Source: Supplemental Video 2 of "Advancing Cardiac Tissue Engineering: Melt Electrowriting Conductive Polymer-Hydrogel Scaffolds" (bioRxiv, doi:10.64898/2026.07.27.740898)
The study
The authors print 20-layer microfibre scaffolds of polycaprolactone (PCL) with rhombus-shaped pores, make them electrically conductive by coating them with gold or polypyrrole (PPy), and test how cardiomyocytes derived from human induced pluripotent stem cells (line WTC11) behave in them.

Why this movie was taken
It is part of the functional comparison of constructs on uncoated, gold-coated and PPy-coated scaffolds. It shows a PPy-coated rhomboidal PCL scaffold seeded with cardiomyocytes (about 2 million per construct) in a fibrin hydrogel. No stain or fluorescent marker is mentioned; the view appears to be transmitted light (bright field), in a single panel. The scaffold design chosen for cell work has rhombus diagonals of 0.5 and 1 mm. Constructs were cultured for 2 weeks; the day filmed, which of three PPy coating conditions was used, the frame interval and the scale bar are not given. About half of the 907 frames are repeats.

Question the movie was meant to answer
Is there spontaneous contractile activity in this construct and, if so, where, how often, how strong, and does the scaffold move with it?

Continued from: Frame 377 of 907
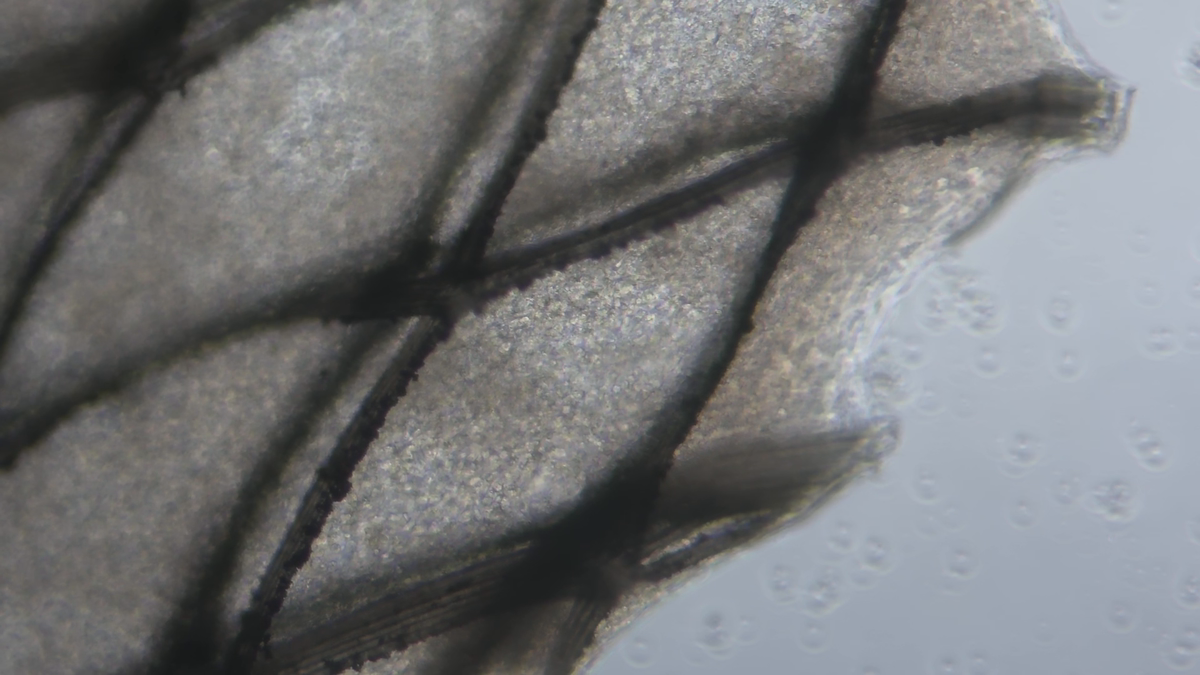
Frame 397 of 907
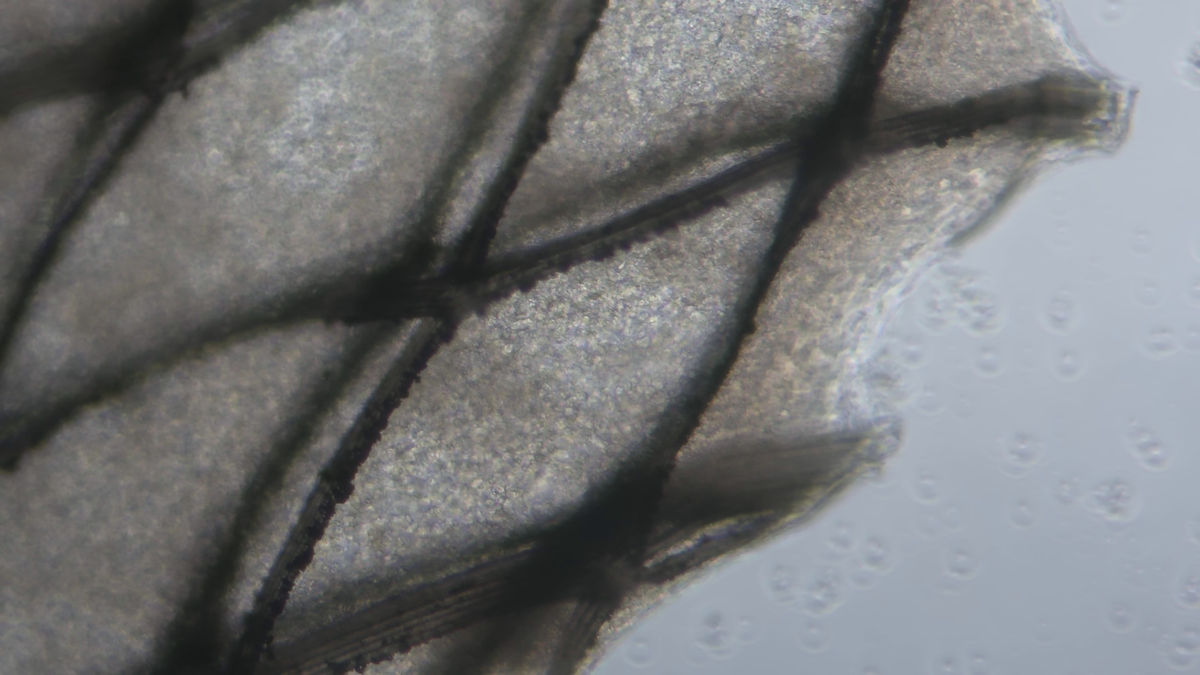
The cardiac tissue relaxes through this interval. The central pore, its walls, the junctions and the protruding fibre ends all move back toward the medium, recovering about two-thirds of the inward excursion, quickly at first and then more slowly. The construct keeps its displacement along the free edge. Loose cells stay put, and the pore's granular pattern keeps its spacing from the walls.

Outward movement that slows as it proceeds fits falling calcium, detaching crossbridges and viscoelastic recoil of fibrin and lattice. It follows the peak directly, with no plateau, as in the second beat, so the main twitch is short while the sideways displacement outlasts it.

Tissue and lattice again travel together without visible pore narrowing. The lasting sideways shift may reflect a second, slower source of tension elsewhere, but nothing in view identifies it.

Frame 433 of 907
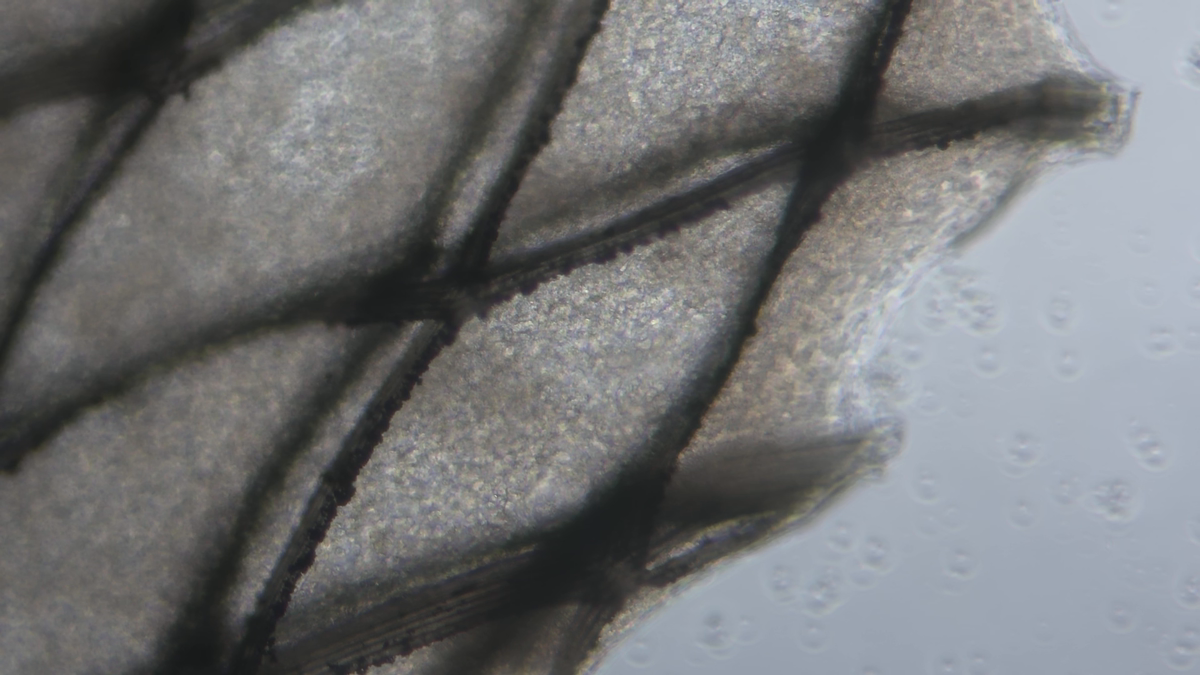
The cardiac tissue is still recovering from its third beat. Cells and struts creep toward the medium through the whole interval, pass the rest position and overshoot slightly by the end. They stay displaced along the free edge until the last few frames, when the quick return along it begins and the pore texture softens. Loose cells stay put.

The slow creep fits viscoelastic settling of fibrin and lattice after the crossbridges have mostly detached. The overshoot followed by a sideways step repeats the end of the first two beats at the same point in the sequence.

The time from inward stroke to sideways return is now about 74 frames, against about 63 in the first beat, so this late phase may be lengthening. The pore keeps its shape, and the source of the late tension remains unknown.

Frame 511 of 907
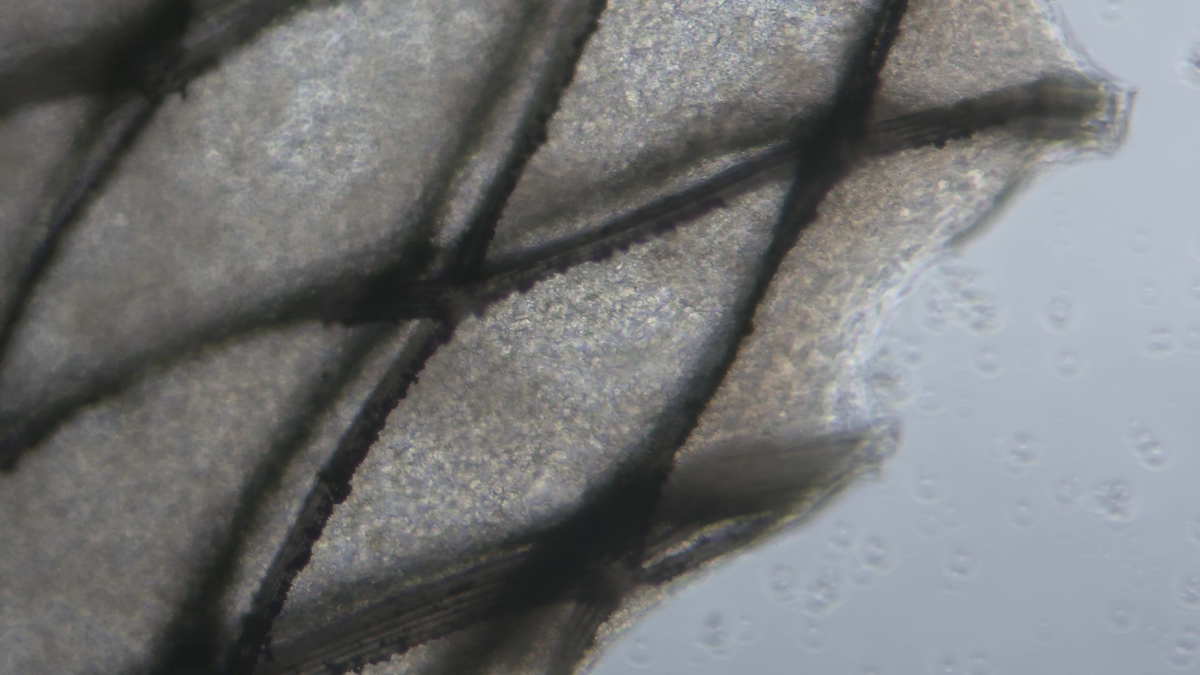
The cardiac tissue returns to rest, pauses, and then starts its fourth contraction. The sideways step finishes by about frame 445, and cells and lattice then lie almost still until about frame 500, with pore texture sharp again. The central pore and both walls then move into the construct, about half-way through the stroke at the latest frame, and the protruding fibre ends follow almost as far. The loose cells stay put.

Rest followed by a renewed inward pull fits cardiomyocytes at low calcium, then a new calcium release and sarcomere shortening. The stroke comes about 151 frames after the previous one, so the rhythm is steady. This time there is no clear outward drift beforehand, and the start is less abrupt.

Both walls of the pore move together and it does not visibly narrow, so the force again reaches the lattice as a whole. The resting position has crept slightly inward since the first beats, perhaps slow settling or a little residual tension.

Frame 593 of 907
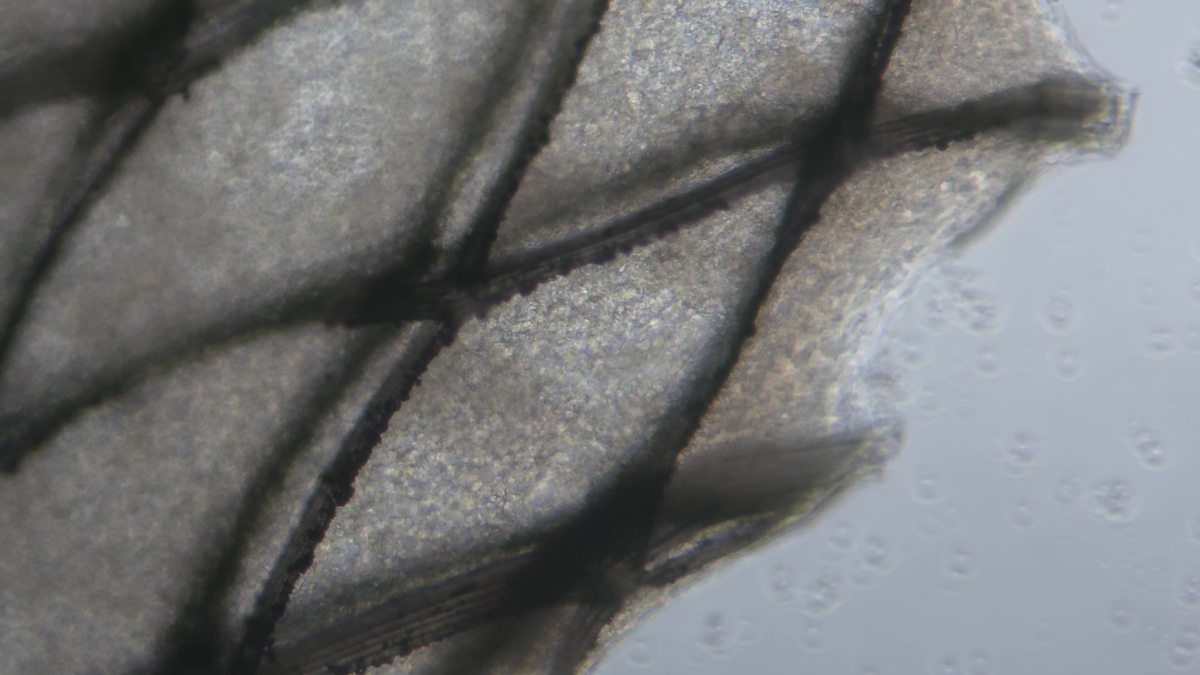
The cardiac tissue completes its fourth contraction and goes through nearly all of its relaxation. Cells and struts reach their innermost position near frame 525, then recover toward the medium, quickly at first and slowly after about frame 555, while the construct stays displaced along its free edge. In the last few frames they overshoot rest slightly and begin the quick return along the edge. The loose cells stay put.

The tissue is held inward only briefly, as expected of a calcium-driven twitch. What lasts is the sideways displacement, from about frame 540 to 590, a longer hold than in the earlier beats. Slower relaxation of some muscle region, or a separate region contracting with its own timing, could produce that hold.

The pore's walls keep their separation, so cells and coated lattice again move as one. The beat has the size and order of the earlier ones, which shows a stable rhythm but not its origin or force.

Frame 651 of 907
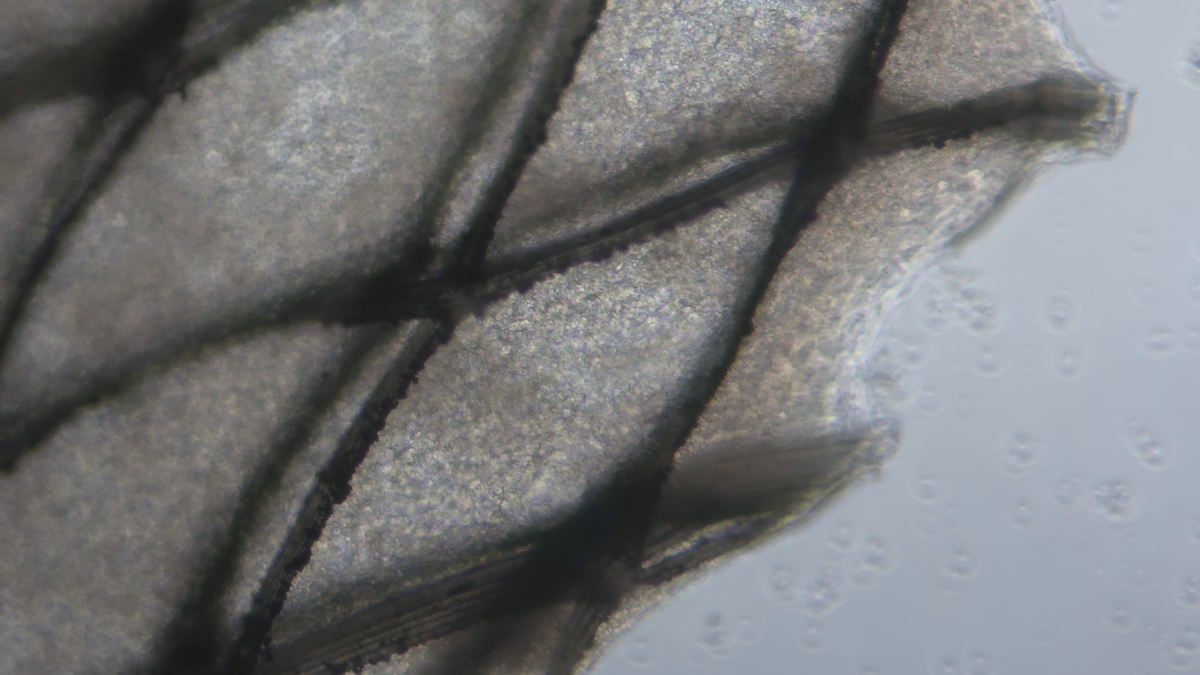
The cardiac tissue finishes its return to rest, pauses, and then begins its fifth contraction. The sideways step is over by about frame 600, and cells and lattice then stay almost still until about frame 640, with the pore texture at its sharpest. In the last few frames the central pore, both its walls and the fibre ends move inward together, and the distinctive cell cluster near the pore's lower wall fades. The loose cells stay put.

Only one contraction starts in this interval. It comes about 139 frames after the previous stroke, the shortest gap so far, and the pause before it is also shorter. Spontaneous pacemaking in iPSC-derived cardiomyocytes generally varies from beat to beat, so one early beat is not remarkable.

Calcium release and sarcomere shortening would explain the abrupt start. The pore barely narrows, so contraction in its own cells cannot be separated from pulling by muscle elsewhere.

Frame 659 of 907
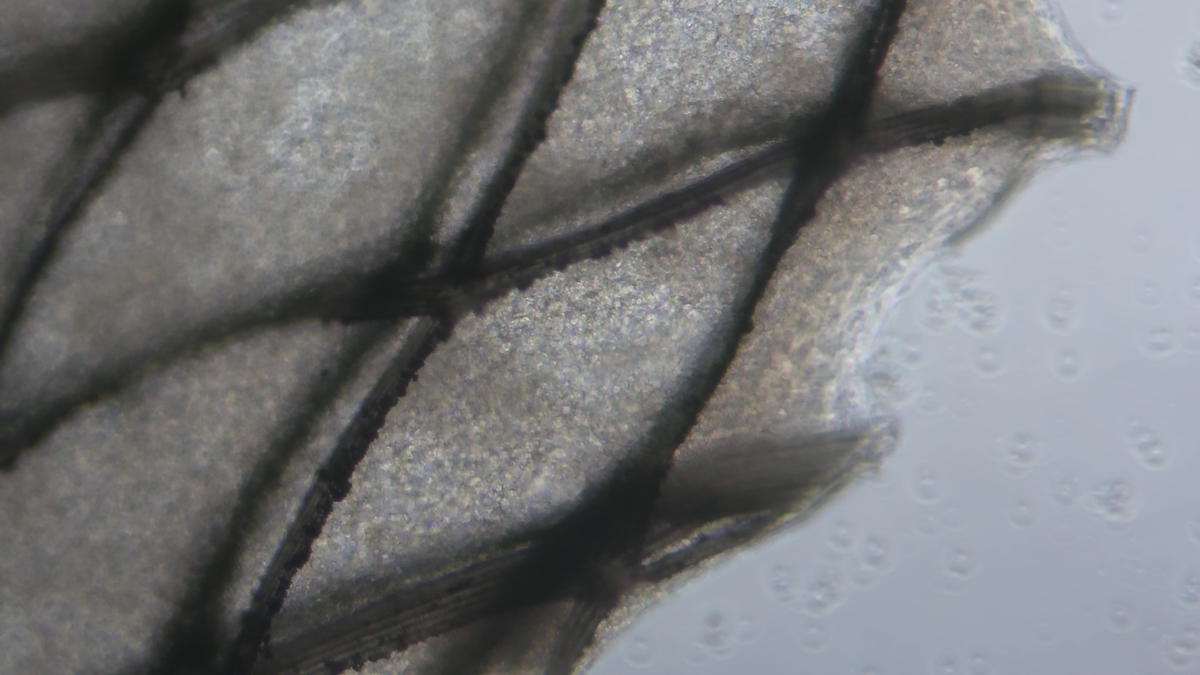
The cardiac tissue is contracting, moving fast into the construct. Within these few frames the central pore, both coated walls and the protruding fibre ends go from about half-way to almost the full inward excursion, and they also swing along the free edge. The loose cells stay put. Pore texture softens, so the tissue is tilting or moving in depth as well.

This is the steep part of the twitch begun in the previous interval, when calcium-activated crossbridges shorten the sarcomeres faster than fibrin and lattice can hold them back. The swing along the edge comes earlier in this stroke than in the previous ones, when it mostly followed the inward peak.

The field is compressed by only about 0.14% and the pore keeps its shape. The lattice is moved bodily rather than deformed, and the pulling muscle still cannot be placed.

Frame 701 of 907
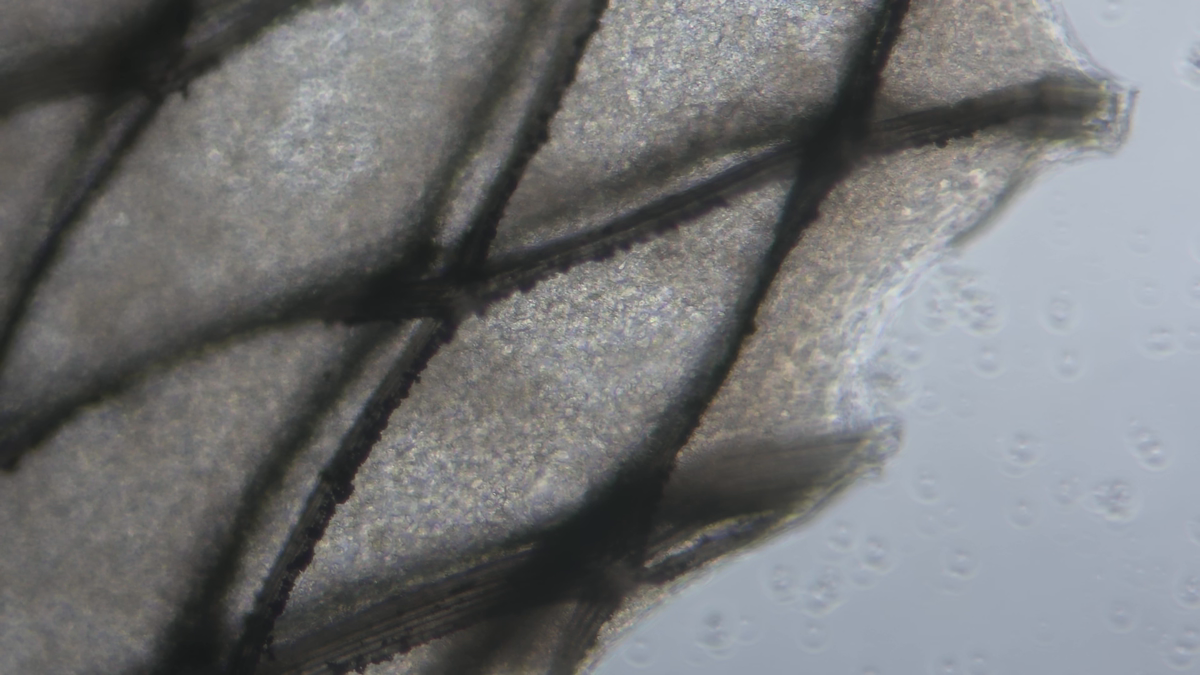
The cardiac tissue passes the peak of its fifth contraction and relaxes. The inward position peaks near frame 661 and the swing along the free edge near 669, farther than in earlier beats. Cells, struts and fibre ends then move back toward the medium through the rest of the interval, recovering most of the inward excursion, and pore texture regains detail. The construct stays displaced along its edge. The loose cells stay put.

A brief peak with prompt recovery fits a twitch: calcium is removed, crossbridges detach, and fibrin and lattice recoil. The larger sideways swing suggests the net pull has turned somewhat toward the edge, perhaps because another region now contracts closer in time to the inward stroke.

The pore does not visibly narrow, so tissue and lattice again travel together. Where the force arises remains unknown.

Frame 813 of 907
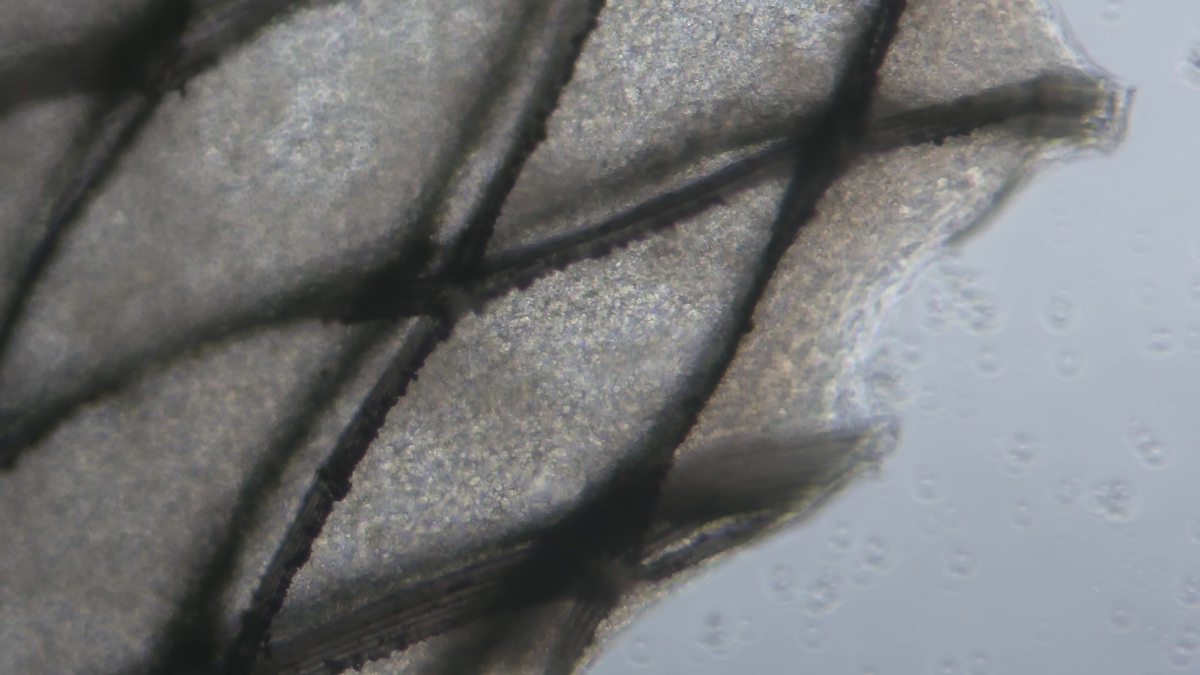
The cardiac tissue completes its fifth beat, rests briefly, and contracts a sixth time. At first it creeps toward the medium while held along its free edge. Near frame 748 it snaps back along the edge to rest, then stays almost still from about 755 to 790. After a small drift it sweeps inward again and is close to its peak at the latest frame, with the protruding fibre ends carried along and the pore texture softened. The loose cells stay put.

The stroke comes about 154 frames after the fifth, so the rhythm is holding. The displaced phase, from inward stroke to sideways return, has grown to about 97 frames from about 63 in the first beat, and the rest has shortened to match. Relaxation may be slowing in part of the tissue, or two regions may beat at slightly different rates and drift in phase.

The central pore keeps its shape, so tissue and lattice still move as one.

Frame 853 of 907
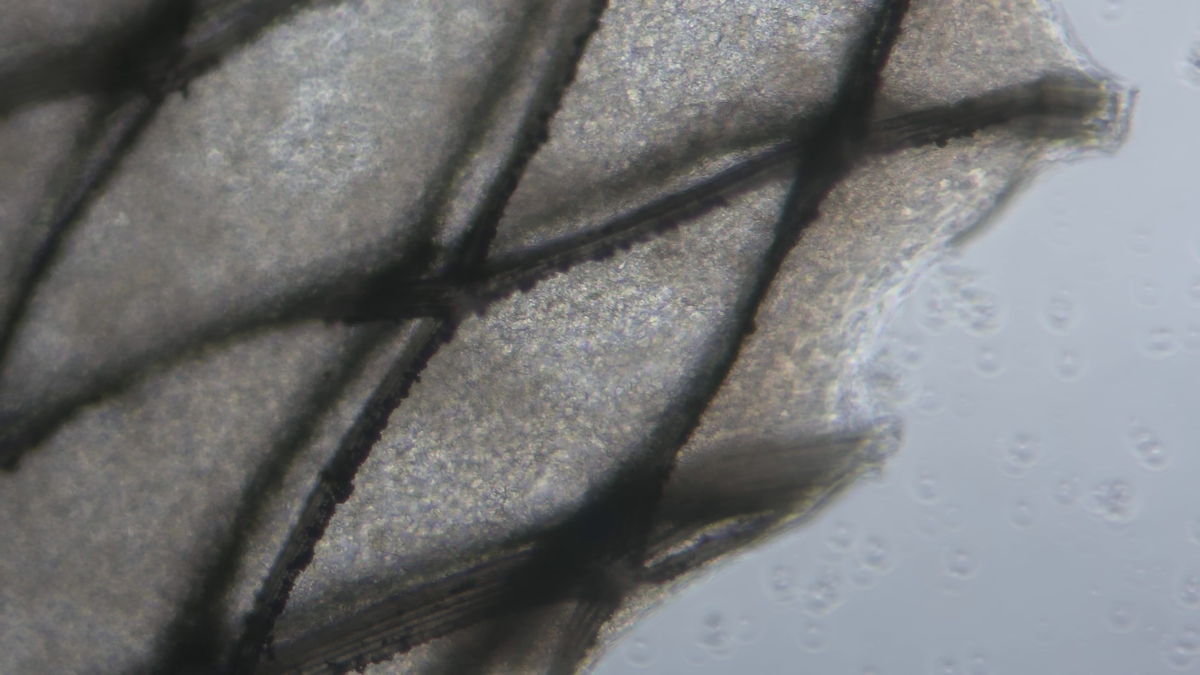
The cardiac tissue passes its sixth peak and relaxes. It is innermost near frame 815 and swings farthest along its free edge near 823, more than in any earlier beat. Cells, struts and both protruding fibre ends then ease back toward the medium for the rest of the interval, without a hold, recovering most of the inward excursion. The construct stays displaced along its edge. The loose cells stay put.

This fits one twitch: as calcium is removed, crossbridges detach and the elastic lattice and fibrin recoil. The brief inward peak, with slight compression of the field, agrees with every earlier beat that inward is the contracted state.

The growing sideways swing again suggests a second pull whose timing is shifting relative to the main stroke, though nothing in view shows its source. The central pore keeps its shape, so tissue and coated walls move together. Force remains unknown.

